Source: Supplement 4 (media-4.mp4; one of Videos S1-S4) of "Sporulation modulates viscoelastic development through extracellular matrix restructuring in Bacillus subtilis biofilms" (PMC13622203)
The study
The authors compare biofilms of wild type, a spore-deficient mutant (ΔPs, lacking a spo0A promoter) and two matrix mutants, using rheometry at 24 and 72 hours of growth on MSgg agar at 30°C. They also disturb biofilms by hand under a stereo microscope.

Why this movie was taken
It is a qualitative mechanical test. The label reads ΔpgsB, a strain that cannot make the matrix polymer poly-γ-glutamic acid but can still form spores. Biomass is pushed with the bottom of a 1.5 mL microcentrifuge tube. Single greyscale stereo-microscope view from above; brightness is not described as reporting a specific marker. The printed clock runs from 00:00:00 to 00:02:55, probably h:min:s, so about 1 s per frame. Scale bar 1 mm. Biofilm age (24 or 72 hours) is not shown in the frames.

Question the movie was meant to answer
How does this biofilm respond while it is being pushed and after the push?

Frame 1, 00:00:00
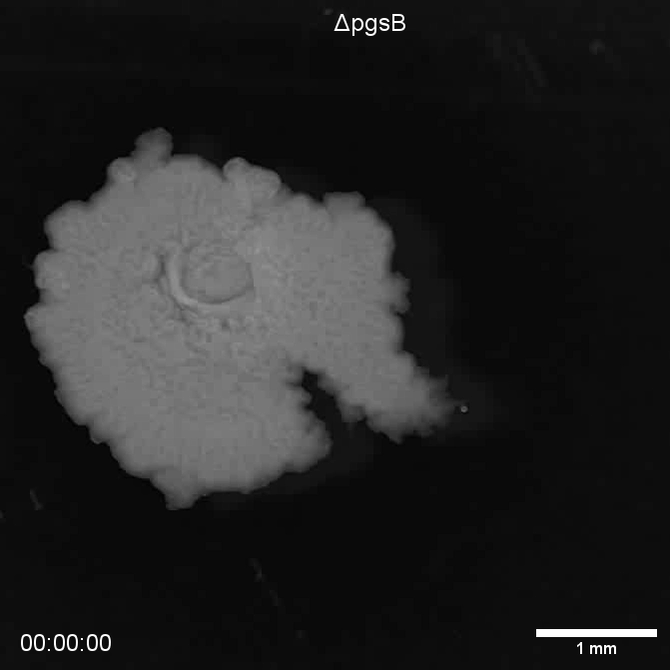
The subject is a Bacillus subtilis biofilm, a dense community of cells held together by secreted matrix. In other work on this species, that matrix includes exopolysaccharide, TasA protein fibres and a water-repellent BslA coat, and some cells become spores through the regulator Spo0A. This ΔpgsB strain cannot make poly-γ-glutamic acid, a charged, water-binding polymer that can make biomass slimy, but its other matrix components and its ability to sporulate should remain. The push asks how the remaining network carries load: recoil would indicate stored elastic energy, lasting deformation would indicate flow or plastic rearrangement, and tearing would indicate failed cohesion.

For now the biofilm is at rest, with no tool visible. The cells form an opaque, finely textured mass about 3.5 mm across, whose lobed rim probably reflects uneven outward growth. A raised, curved ridge borders a disc roughly 0.6 mm wide near the middle, perhaps the original inoculation site or a buckled fold. A deep, ragged cleft separates two arms of biomass; it could be a growth gap or an earlier tear, and one frame cannot decide. The open cleft does show that the biomass holds its shape there rather than quickly flowing together. Neither spores nor biofilm age can be read from this view.

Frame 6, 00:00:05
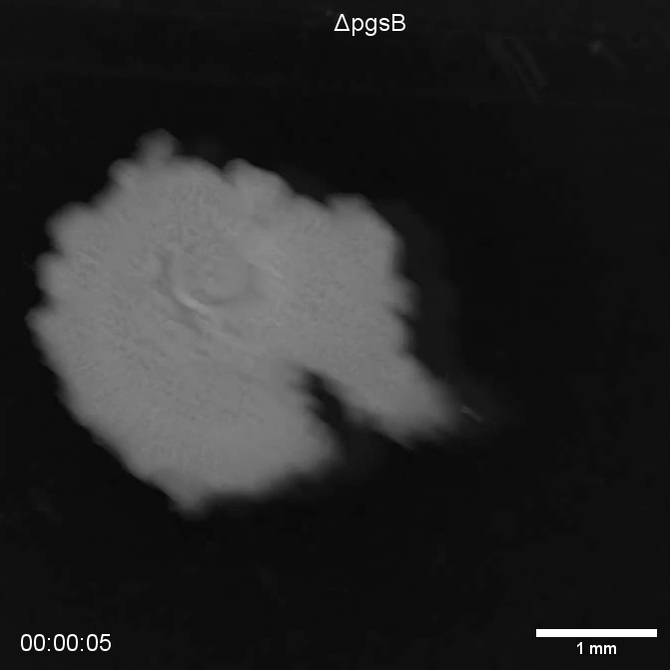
The biofilm keeps its shape for the first four seconds, then is jolted as a unit, probably by handling of the plate just before or at the start of the push. Through 00:00:04 the lobes, the ridge and the cleft do not change, so the unloaded matrix shows no visible creep or sagging over seconds. That fits a network that supports its own weight, but seconds are too short to exclude slow flow.

At 00:00:05 the rim and surface texture smear, and a small particle beyond the tip of the narrower arm becomes a streak roughly 0.2 mm long. Faint marks on the surrounding surface blur too, so the support is probably moving with the biofilm, and the softened wrinkles are motion blur rather than matrix flattening. The two arms and the central ridge keep their arrangement, with no tear and no tool visible. A slight strain hidden in the blur cannot be excluded, so this frame does not yet test recoil or cohesion.

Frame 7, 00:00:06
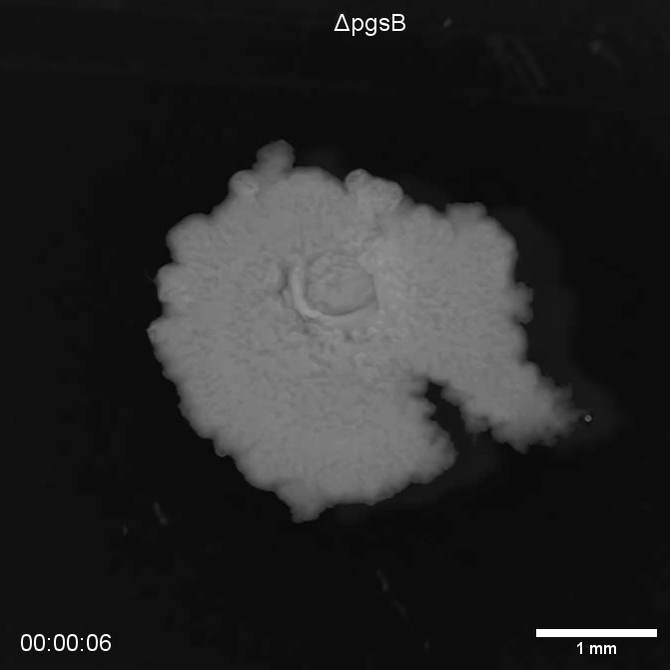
The ΔpgsB biofilm is carried about 1 mm sideways with its support and stays intact, so it has been repositioned rather than pushed. The outer lobes, cleft, central disc and the particle beyond the narrow arm all shift by nearly the same amount, and several faint marks on the surrounding surface travel with them. The particle is a compact dot again and the rim and wrinkles are sharp, which supports the earlier reading that their smearing was motion blur.

The width of the biofilm, the gap between its arms and its central ridge show no clear lasting distortion. Cells and matrix therefore stay together and in place on the surface without poly-γ-glutamic acid, probably through the remaining exopolysaccharide and TasA network and adhesion to the agar. But a moving plate loads the biomass only weakly, mainly through inertia. With no tool in view, elastic recoil, yielding and tear resistance remain untested.

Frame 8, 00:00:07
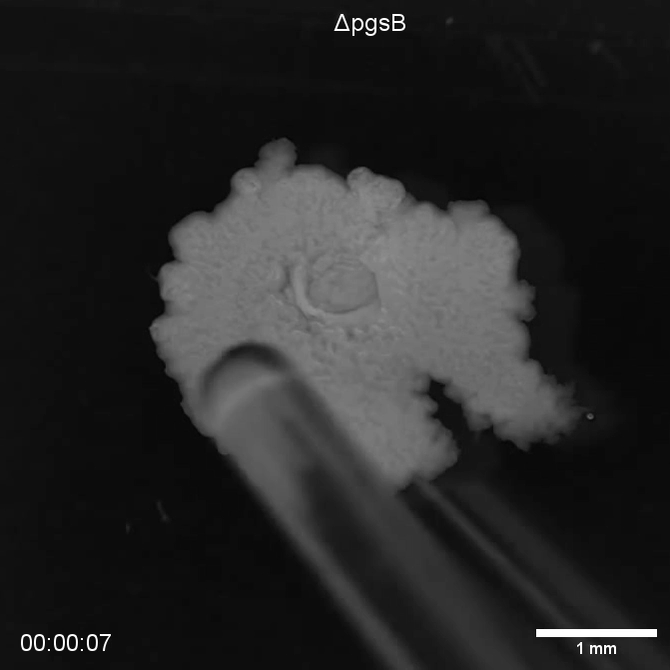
The biofilm is not yet visibly deforming, although the rounded bottom of the microcentrifuge tube now lies over its broader arm, between the outer rim and the central disc. The biomass beside and ahead of the tip has not bulged, folded or cracked, and the cleft and both arms keep their shape. The whole colony shifts by only about 0.02 mm, with the particle beyond the narrow arm moving alongside it, so this is slight plate movement rather than strain. The tube is blurred while the wrinkles beside it stay sharp, so it is probably still above the surface. Light contact cannot be excluded, because the tube hides the biomass beneath it.

The central ridge looks slightly fainter along its lower side, but the tube probably alters the lighting there. This state is therefore the unloaded reference: with no visible strain yet, the matrix has shown neither stored elastic energy nor yielding.

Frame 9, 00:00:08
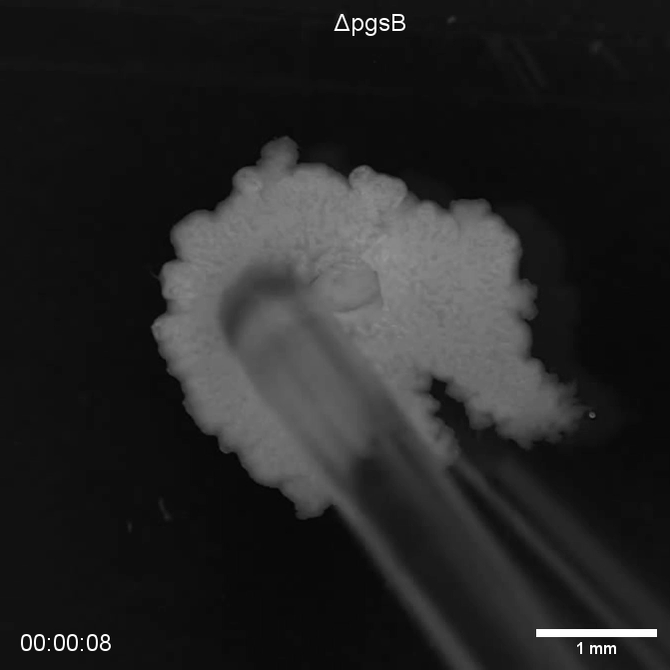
The ΔpgsB biofilm still shows no visible strain, although the tube tip has advanced about 0.7 mm inward and now covers the curved ridge beside the central disc. The uncovered part of the broader arm, where the tube lay a second ago, has a continuous lobed rim and no groove, pile-up or tear. The cleft and the exposed edge of the disc also keep their shape, and the slight shift of about 0.02 mm is again shared by the outer lobes and the particle beyond the narrow arm.

A tip dragging through soft biomass would be expected to leave a furrow or push material ahead of it, so the tube is probably still passing above the surface, as its blurred end suggests. Very light contact with full elastic recovery within a second cannot be excluded. The wrinkles below the disc look fainter, but the tube's effect on the lighting could explain that. The matrix's strength without poly-γ-glutamic acid therefore remains untested.

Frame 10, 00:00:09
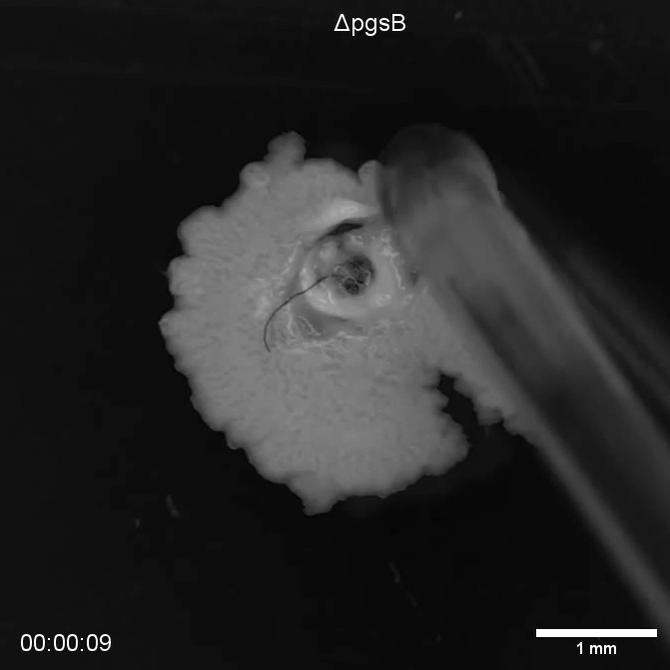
The ΔpgsB biofilm has now yielded locally at its centre: the tube evidently pressed in and moved on between these frames, so loading itself is not seen. The smooth disc has become a pale ring around a dark pit about 0.3 mm wide, with a dark crescent-shaped gap and a raised fold on one side and broken, wrinkled surface around it. The matrix was probably compressed, displaced and partly torn. The pit may expose agar, although shadow or transferred debris could also darken it. The thin curved line running outward could be a crack or a fibre left by the tube.

The visible outer lobes and cleft keep their shape, shifting only about 0.07 mm along with marks on the support, so strain stayed within roughly 1.3 mm. With the tip now over the other side of the biofilm, the uncovered pit remains open: recoil is incomplete so far, but partial recovery within this second, or slower recovery later, remains possible.

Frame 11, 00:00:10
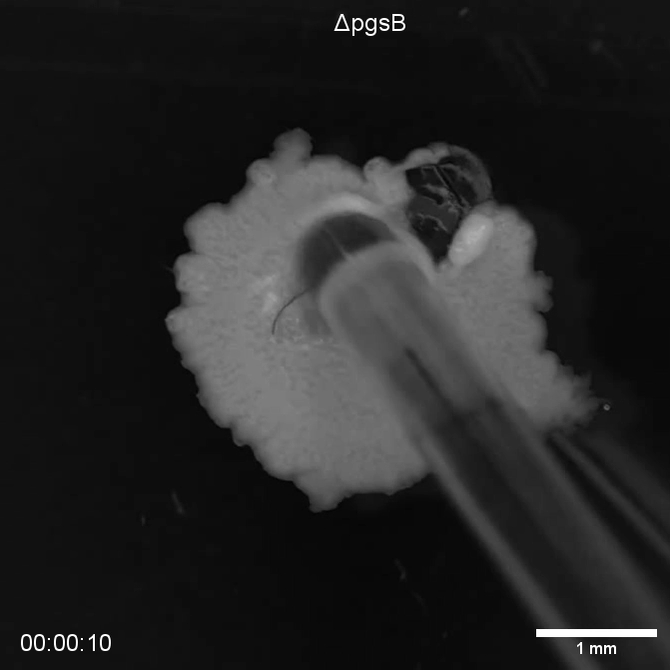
The ΔpgsB biofilm fails locally at a second site: where the tube lay a second ago, the biomass has been cleared from a patch about 0.7 by 0.9 mm. Most of the patch is dark, so the support is probably exposed, with thin strands, a thin grey remnant roughly 0.3 mm across and a narrow outer rim left. Beside it sits a bright, compact lump about 0.5 mm long, probably displaced matrix and cells gathered into a thicker mass. Adhesion to the support therefore probably gave way over most of the patch, while the remnant and strands suggest that tearing also ran through the biomass. Some biomass may also have stuck to the tube.

The sharp patch edges show no visible flow back within a second, and the adjacent arm and distant lobes keep their shape. The tip is now back over the central pit, bordered by a pale ridge that may be biomass pushed ahead, but the tube hides any recovery there. The thin curved line has shifted about 0.1 mm relative to the lobes, favouring a dragged fibre over a crack.

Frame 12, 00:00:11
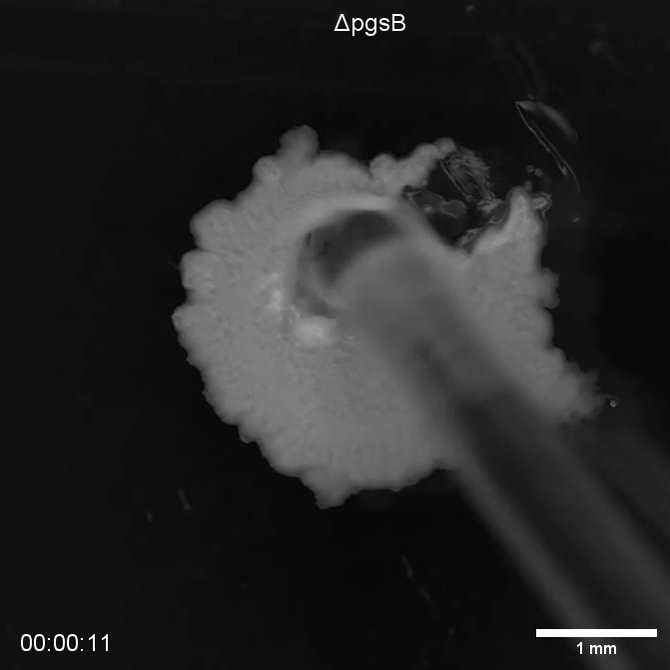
The ΔpgsB biofilm breaks through at its margin: the thin rim that closed the cleared patch has been severed and partly scraped into streaks, so the gap now opens to the bare surface. The tube probably swept outward and returned between frames. A fresh mark about 0.9 mm long lies beyond the edge with small fragments nearby, which fits scraped agar or smeared residue.

The neighbouring biomass has been drawn into a pointed, pale-edged horn reaching roughly 0.2 mm past its earlier outline. It stretched and piled up before separating, as expected of a cohesive, plastic material rather than a brittle one. The bright lump has left its place, either spread into that edge or carried off by the tube. A new lump about 0.3 mm long beside the central pit could be such transferred biomass or locally displaced matrix.

The curved line at the pit has gone, further favouring a fibre. The distant lobes only shift with the support, so damage remains local, and the gap shows no closure by flow.

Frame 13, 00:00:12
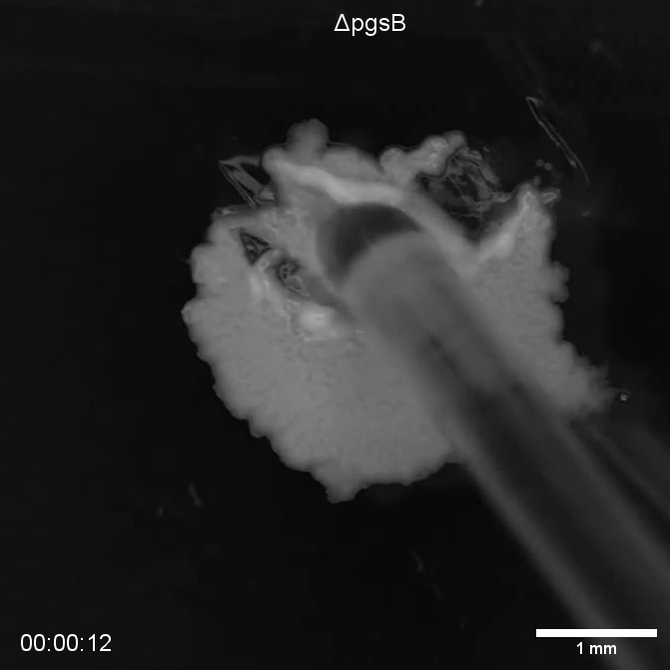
The ΔpgsB biofilm yields along a third path: a furrow about 0.7 mm wide now runs from the central pit out through the previously intact lobed margin. The tube probably swept outward and back within this second. Displaced biomass stands as a bright, continuous ridge about 1.1 mm long on one side, while the other side is ragged, with two dark gaps about 0.3 mm long that may expose agar. Parallel streaks beyond the broken rim resemble the earlier scrape.

The matrix thus piles up like a soft, plastic solid but also tears. Grey biomass still covers much of the furrow floor, so here failure was probably largely within the biomass rather than at the agar, or the pressure was lighter than at the cleared patch.

The first gap, the horn and the lump beside the pit have mostly just shifted about 0.1 mm with the support. The exposed damage shows no clear closure over a second, though the tube still hides the pit.

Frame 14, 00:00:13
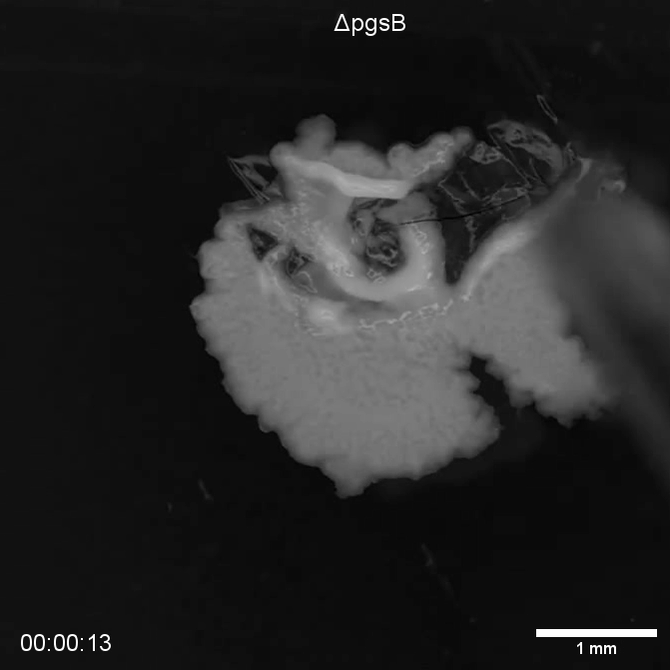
The ΔpgsB biofilm keeps the shape the tool pressed into it. As the tube leaves the centre, it uncovers a pit about 0.45 by 0.7 mm, larger than at 9 s. A smooth U-shaped fold surrounds the pit, probably matrix and cells moulded aside by the rounded tip. No substantial recoil is visible, so most of this strain is irreversible, though rebound faster than a second could be missed.

The tube has probably also swept outward through the first gap, which now extends nearer the pit and further past the old margin. Only thin residues remain there. The horn has been drawn out along a continuous raised edge about 1.5 mm long, so biomass again stretches and piles up while its attachment fails.

The furrow's ridge persists, but its inner end is cut off. The cleft and distant lobes hold their form. A dark thread now crosses from the pit into the gap, on the opposite side of the pit from the line seen at 9 s. The part of the gap that lay open a second ago showed no such thread, so the tool probably towed a fibre across during this stroke; a fresh agar crack remains possible.

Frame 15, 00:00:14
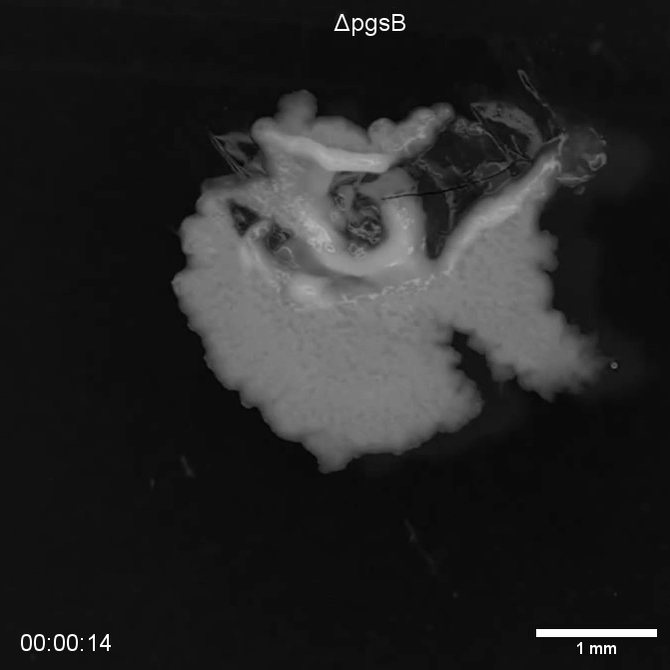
The ΔpgsB biofilm is now unloaded, with the tube out of view, and it keeps the deformation imposed on it. The lobes, pit and surface marks all shift together by about 0.25 mm, so the plate moved. Against that shared shift, the U-shaped fold, furrow ridge and cleared gap match their earlier places to within about 0.01 mm, so they show no clear closure or relaxation. Any large elastic recoil would have to have finished within the past second; slower creep needs longer viewing.

Withdrawal uncovers the arm beside the gap. Its far margin is still lobed and its surface continuous, so the hovering tube had not crushed it. The thick raised edge ends bluntly, but a thin glistening outline runs on to a point almost 0.2 mm beyond it, probably a liquid film drawn out as the tool lifted away. Next to it lies a thin, ragged patch about 0.35 mm across, probably smeared cells and matrix. The remaining matrix therefore supports steep, displaced folds without poly-γ-glutamic acid, consistent with a yield-stress material.

The dark thread keeps its place across pit and gap, so it is now stuck down or is an agar crack.

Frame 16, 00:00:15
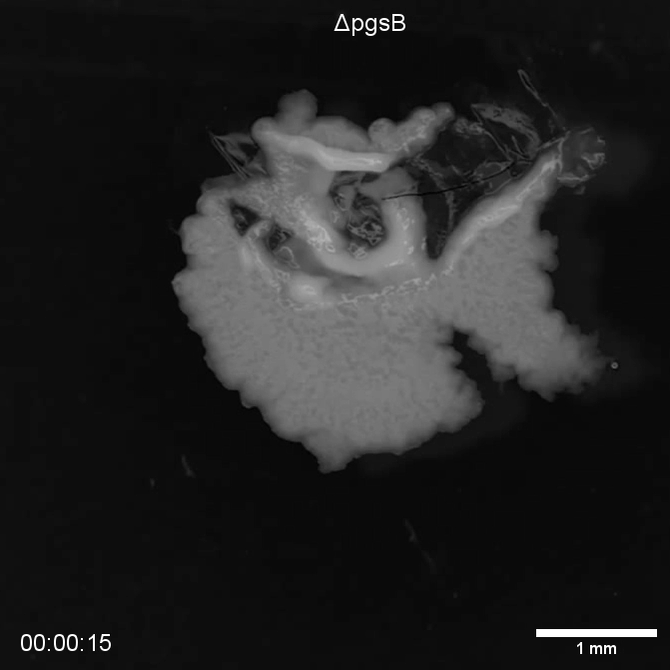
The ΔpgsB biofilm holds its imposed shape through the first full second of visible rest, while liquid on it is already settling. The plate is now still, so this is a cleaner recovery test than the last interval. The outer lobes and the particle beyond the narrow arm stay in place, and against them the U-shaped fold, pit, furrow ridge and cleared gap do not move by more than about 0.01 mm. The thick matrix neither slumps nor springs back, so whatever stress remains is probably below its yield stress, although creep over minutes is still possible.

The thin outline drawn out beyond the raised edge pulls back by about 0.04 mm, and the wet-looking band on the scraped surface dims by about 12%. The intact arm dims by only about 3%, so the tool's departure explains part of the change, but a thin film is probably also levelling under surface tension or draining into the agar. Flow of thick biomass is not evident. The dark thread is fixed, leaving its identity unresolved.

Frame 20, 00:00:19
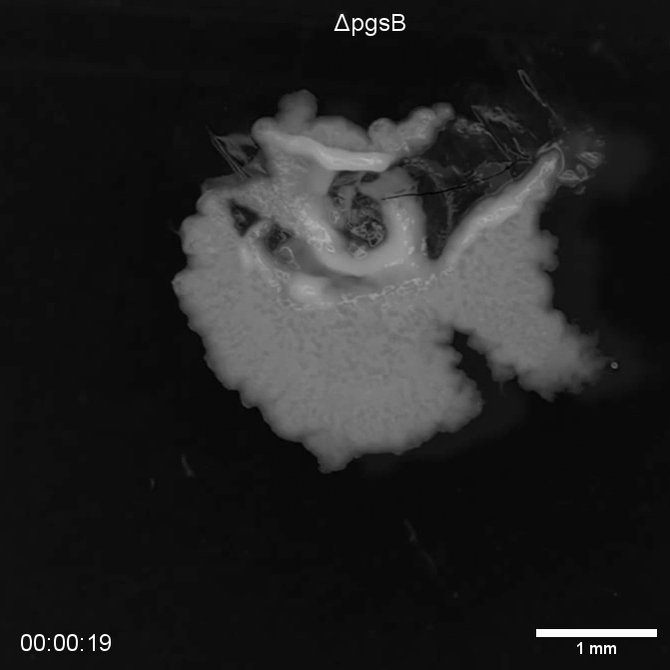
The ΔpgsB biofilm bears its imposed shape through four more seconds of rest, while only surface liquid and its thinnest residues relax. The U-shaped fold, pit, furrow ridge and cleared gap stay in place to within about 0.01 mm, with no recoil or slumping. Thick matrix therefore continues to behave like a soft solid below its yield stress, although slower creep is still possible.

The pointed film outline beyond the raised edge rounds off and retreats by about 0.07 mm, while the thick tip inside it moves by 0.01 mm or less. The wet band on the scraped surface loses most of its remaining excess brightness within these four seconds, and the smear beyond the tip breaks into small glints. Liquid levelling within seconds under surface tension, or draining into the agar, fits both changes; evaporation would probably be slower. The difference between film and thick tip argues against elastic retraction of stretched matrix as the main cause, though a small contribution cannot be excluded.

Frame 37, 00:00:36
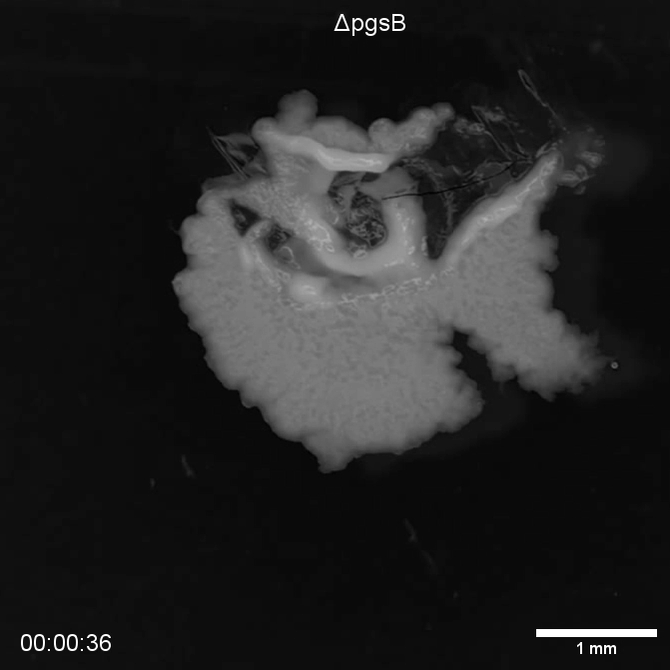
The ΔpgsB biofilm has now kept nearly all of its imposed shape for about 22 seconds without load, but one piece of thick matrix has begun to creep. Measured against the undisturbed lobes, the free end of the furrow ridge, beside the cleared gap, drifts about 5 µm back toward the pit, while the U-shaped fold, raised edge and gap margins move by no more than about 2 µm. This is the direction opposite to the outward push, so it may be delayed elastic recovery; the unsupported end could instead be slumping into the furrow. Against the roughly 0.7 mm furrow it is tiny, so most of the strain is still irreversible on this timescale.

Liquid finishes settling. The film outline around the tip of the raised edge withdraws by a further 0.03 mm, mostly in the first six seconds, then stops. The scraped surface stops dimming by about 00:28, and glints in the pit rearrange more than in the preceding seconds, probably as liquid drains or levels. Remaining stresses thus reshape wet films in seconds, whereas the bulk network yields very little.

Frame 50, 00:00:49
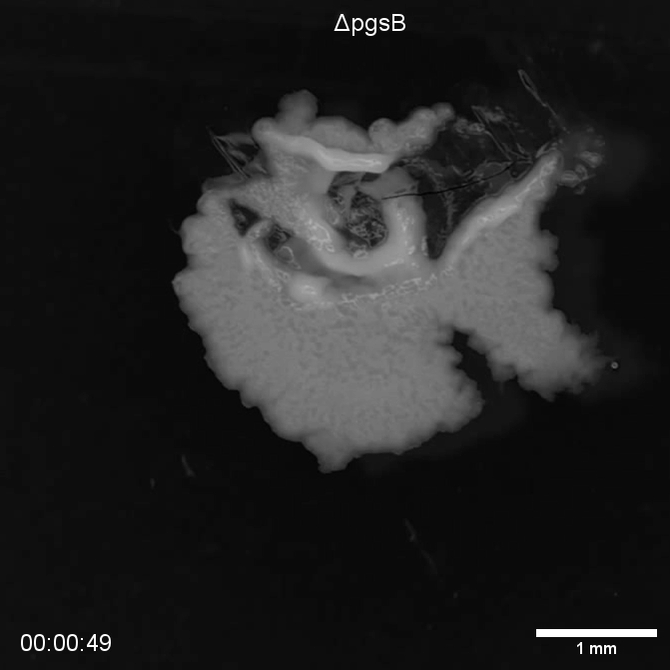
The ΔpgsB biofilm has now held its deformed shape for about 35 seconds without load, and its liquid films have settled, but the furrow ridge continues to creep. Its free end has moved about 4 µm further toward the pit, roughly 9 µm in all, at about 0.3 µm per second. The U-shaped fold, raised edge and cleared gap keep their places to within about 2 µm of the undisturbed lobes, and the pit does not refill.

The film at the tip of the raised edge no longer moves, and the smear beyond it and the wet band on the scraped surface no longer fade measurably. The ridge therefore keeps moving after the liquid has come to rest, which makes its drift more likely a slow viscoelastic response of cells and matrix than a surface-film effect. The matrix network has mostly set in its new arrangement, with only this poorly supported piece still adjusting.

